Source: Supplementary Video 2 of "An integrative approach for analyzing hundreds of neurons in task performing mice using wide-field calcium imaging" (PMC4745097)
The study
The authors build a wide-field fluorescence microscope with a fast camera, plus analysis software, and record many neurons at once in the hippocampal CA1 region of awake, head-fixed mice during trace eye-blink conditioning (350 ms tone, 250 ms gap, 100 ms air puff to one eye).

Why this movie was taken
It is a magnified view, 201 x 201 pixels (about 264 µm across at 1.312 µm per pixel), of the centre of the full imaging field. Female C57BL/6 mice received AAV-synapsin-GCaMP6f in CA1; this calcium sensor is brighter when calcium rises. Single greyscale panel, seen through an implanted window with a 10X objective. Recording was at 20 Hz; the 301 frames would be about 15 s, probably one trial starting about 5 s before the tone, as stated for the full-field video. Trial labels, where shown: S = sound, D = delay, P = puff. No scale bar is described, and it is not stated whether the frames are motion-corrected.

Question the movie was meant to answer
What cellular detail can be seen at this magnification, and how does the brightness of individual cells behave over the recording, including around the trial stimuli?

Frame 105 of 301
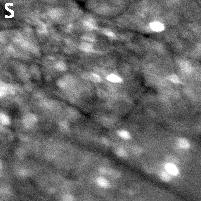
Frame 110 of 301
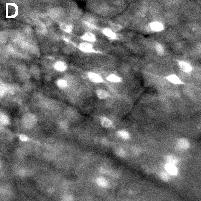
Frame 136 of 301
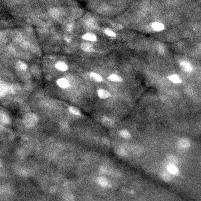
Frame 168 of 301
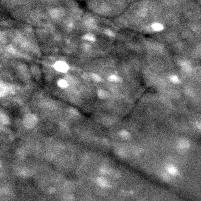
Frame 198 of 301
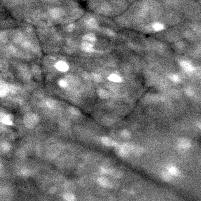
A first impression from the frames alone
Three of the earliest tone-period cells, all with in-plane processes or pointed ends, return together late in the third unlabelled volley. Seen: the lower spindle cell, the slender cell and the pointed right-hand cell are all already visible at frame 105, early in the tone-period recruitment. About 7 s later they occupy the same places and rise again within about half a second (frames 242 to 251), after the volley's first recruits have peaked. Many other tone-period cells do not return clearly: the upper partner of the stacked pair, the body beside the central soma, the ring-like soma and the outer right-hand soma. The returning cells share a shape, elongated with processes in the image plane. Inference: a shape-defined class, such as horizontal stratum oriens interneurons, may be driven by both tone-related input or arousal and by the aftermath of a population volley. Alternatively, this may be partial reactivation of a tone-period assembly. The earlier notes described the late pair but did not link all three to tone onset.

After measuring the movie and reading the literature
Three tone-activated hippocampal neurons fire again seven seconds later
In one trial, three neurons that light up as a tone begins light up together again about seven seconds later, just after a burst of many neurons, but their shape is ordinary for the field and the paper already plots two other tone-responsive neurons doing much the same.

First, what could not be done: whether these cells share timing on other trials, and what cell type they are, cannot be tested with the movies supplied. Everything below concerns 3 cells in 1 trial.

Many CA1 neurons switch on within about half a second of the tone. Three of them, the spindle, slender and right-hand cells, switch on again about 7 s later, with half-rise at frames 243-246. They are the only 3 of 41 separated tone cells with a clear sustained late rise. The frames are registered, and the cells brighten while a field-wide flash is fading, so motion and display scaling are poor explanations. The observation is real. Two details need correcting: 14 tone cells start by frame 104, so these are not uniquely the earliest, and the spindle also fires in both earlier volleys.

The interpretation is not supported. Bodies throughout the field are elongated along one common axis in every epoch, and non-returning tone cells share that shape. This suits an obliquely viewed pyramidal layer, which is inference; nothing marks the three as horizontal interneurons, and nothing formally rules it out.

Nor was the tone group recalled as a whole. Only 7 of 43 tone ROIs joined the third volley, against 17 expected. Compared only with neighbours, the shortfall is weaker (6 vs 9.7, p=0.07), so I claim lack of enrichment, not active exclusion. Other tone cells in Video 3 also showed no excess. Two results favour selective return: tone cells were 3 of 17 late joiners against 4 of 125 other volley members (p=0.037), and strong returners started early (p=0.037, vanishing with a small change in cut). Both were tested after the cells had been picked.

The simplest account is that a few dynamic neurons fire to the tone and again in the tail of a synchronous event. The source paper already plots such behaviour: in Supplementary Fig 1B two tone-responsive neurons rise together again about 7-8 s after the tone, and both also rise around motion episodes. Its text notes that some neurons follow motion onset. In related rat work, tone responses and ripples both belong to the inactive state, with ripples stopping at the tone; reactivation of task assemblies in awake ripples is also published. Movement, ripples or chance as the cause here remain untested.

What is left is a small lead: return 0.1-0.5 s after a volley, checkable in the authors' 40 trials.

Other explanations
1. Partial reactivation of a tone assembly: about 17%. FOR: late-joiner enrichment (3/17 vs 4/125, p=0.037, post hoc); returners are 3/14 of cells with onset by 104 vs 0/26 later (p=0.037). AGAINST: moving that cut by one or two frames gives p=0.24-0.26; only 7 of 43 tone ROIs join volley 3, below expectation; Video 3 shows no excess; one trial. The needed test, shared lag across 40 trials with shifted controls, cannot be run.

2. Shape-defined class such as horizontal oriens interneurons: about 7%. FOR: visible in-plane processes on at least the spindle and right cells; Fig 1B shows cells outside the dense band. AGAINST: median aspect ratio is 1.5-1.9 in every epoch and bodies share one axis (57-70 degrees from vertical, resultant 0.82-0.92). Non-returning tone cells match: 1.73 at (77,95), 1.62 at (122,106), and (137,23) has a clear long process. Segmentation did not isolate the three returners cleanly, so their own aspect ratios are not compared. Staining or restricted expression is needed and absent.

3. Motion, display scaling or scattered light: about 3%. FOR: field mean jumps at 235 and 241 and clipped cells dip. AGAINST: the three rise while the mean falls from 123 to 112 (frames 243-247) and stay high beyond 1 s; most neighbours do not follow.

4. New movement or arousal re-driving particular cells: about 3% as a cause separate from the best explanation, and not excludable without behaviour data.

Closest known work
Nearest: the source paper PMC4745097 (opened), Supplementary Fig 1B: two tone-responsive ROIs re-fire together about 7-8 s after tone. Left as new: only that here the return follows a field-wide volley by 0.1-0.5 s.

PMC4972538 (opened, passages): rat trace eyeblink; tone responses occur only in inactive animals, ripples with synchronous bursts precede the tone and stop at it. Same: tone firing and quiet-state bursts in one task. Differs: electrodes; no later return of tone cells in passages read.

PMC8545395 (opened, passages): task assemblies reactivate in awake ripples between trials of auditory trace conditioning. Differs: statistical, electrodes, reward task.

PMC9640218 (opened, passages): distinct ripple patterns recruit orthogonal CA1 assemblies. Differs: no tone.

PMC8064758 (opened, passages): same laboratory and task; co-activity in 1 s after tone. Differs: no later-event test in passages read.

PMC6428725, PMC10875141, PMC6608968: search openings only, not opened.

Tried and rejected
- Video 1 as a repeat: rejected, same trial.
- Early onset predicts return: half-rise looked striking, but clipping biases it early; a low-threshold onset with a sustained-return measure left a cut-dependent effect.
- Late-joiner enrichment at p=0.0098: inflated by counting the spindle twice; de-duplicated p=0.037, still post hoc.
- General avoidance of volleys by tone cells: weakened by the 60 px neighbour null (p=0.065, 0.0004, 0.07 for volleys 1-3), by the 40-level threshold (volley 3 p=0.33) and by the centre-only count (6 vs 8.4). In Video 3 only the last volley is below chance (p=0.015; others 0.10-0.31).
- Video 3 early tone cells as replication: 5 of 8 vs 5 of 15 joined a later volley (hand count); weak, other cells.
- Shape separating returners: not supported. A first shape measure merged saturated neighbours and was dropped.
- Fig 3B as proof of same-trial return: withdrawn after enlarging it.

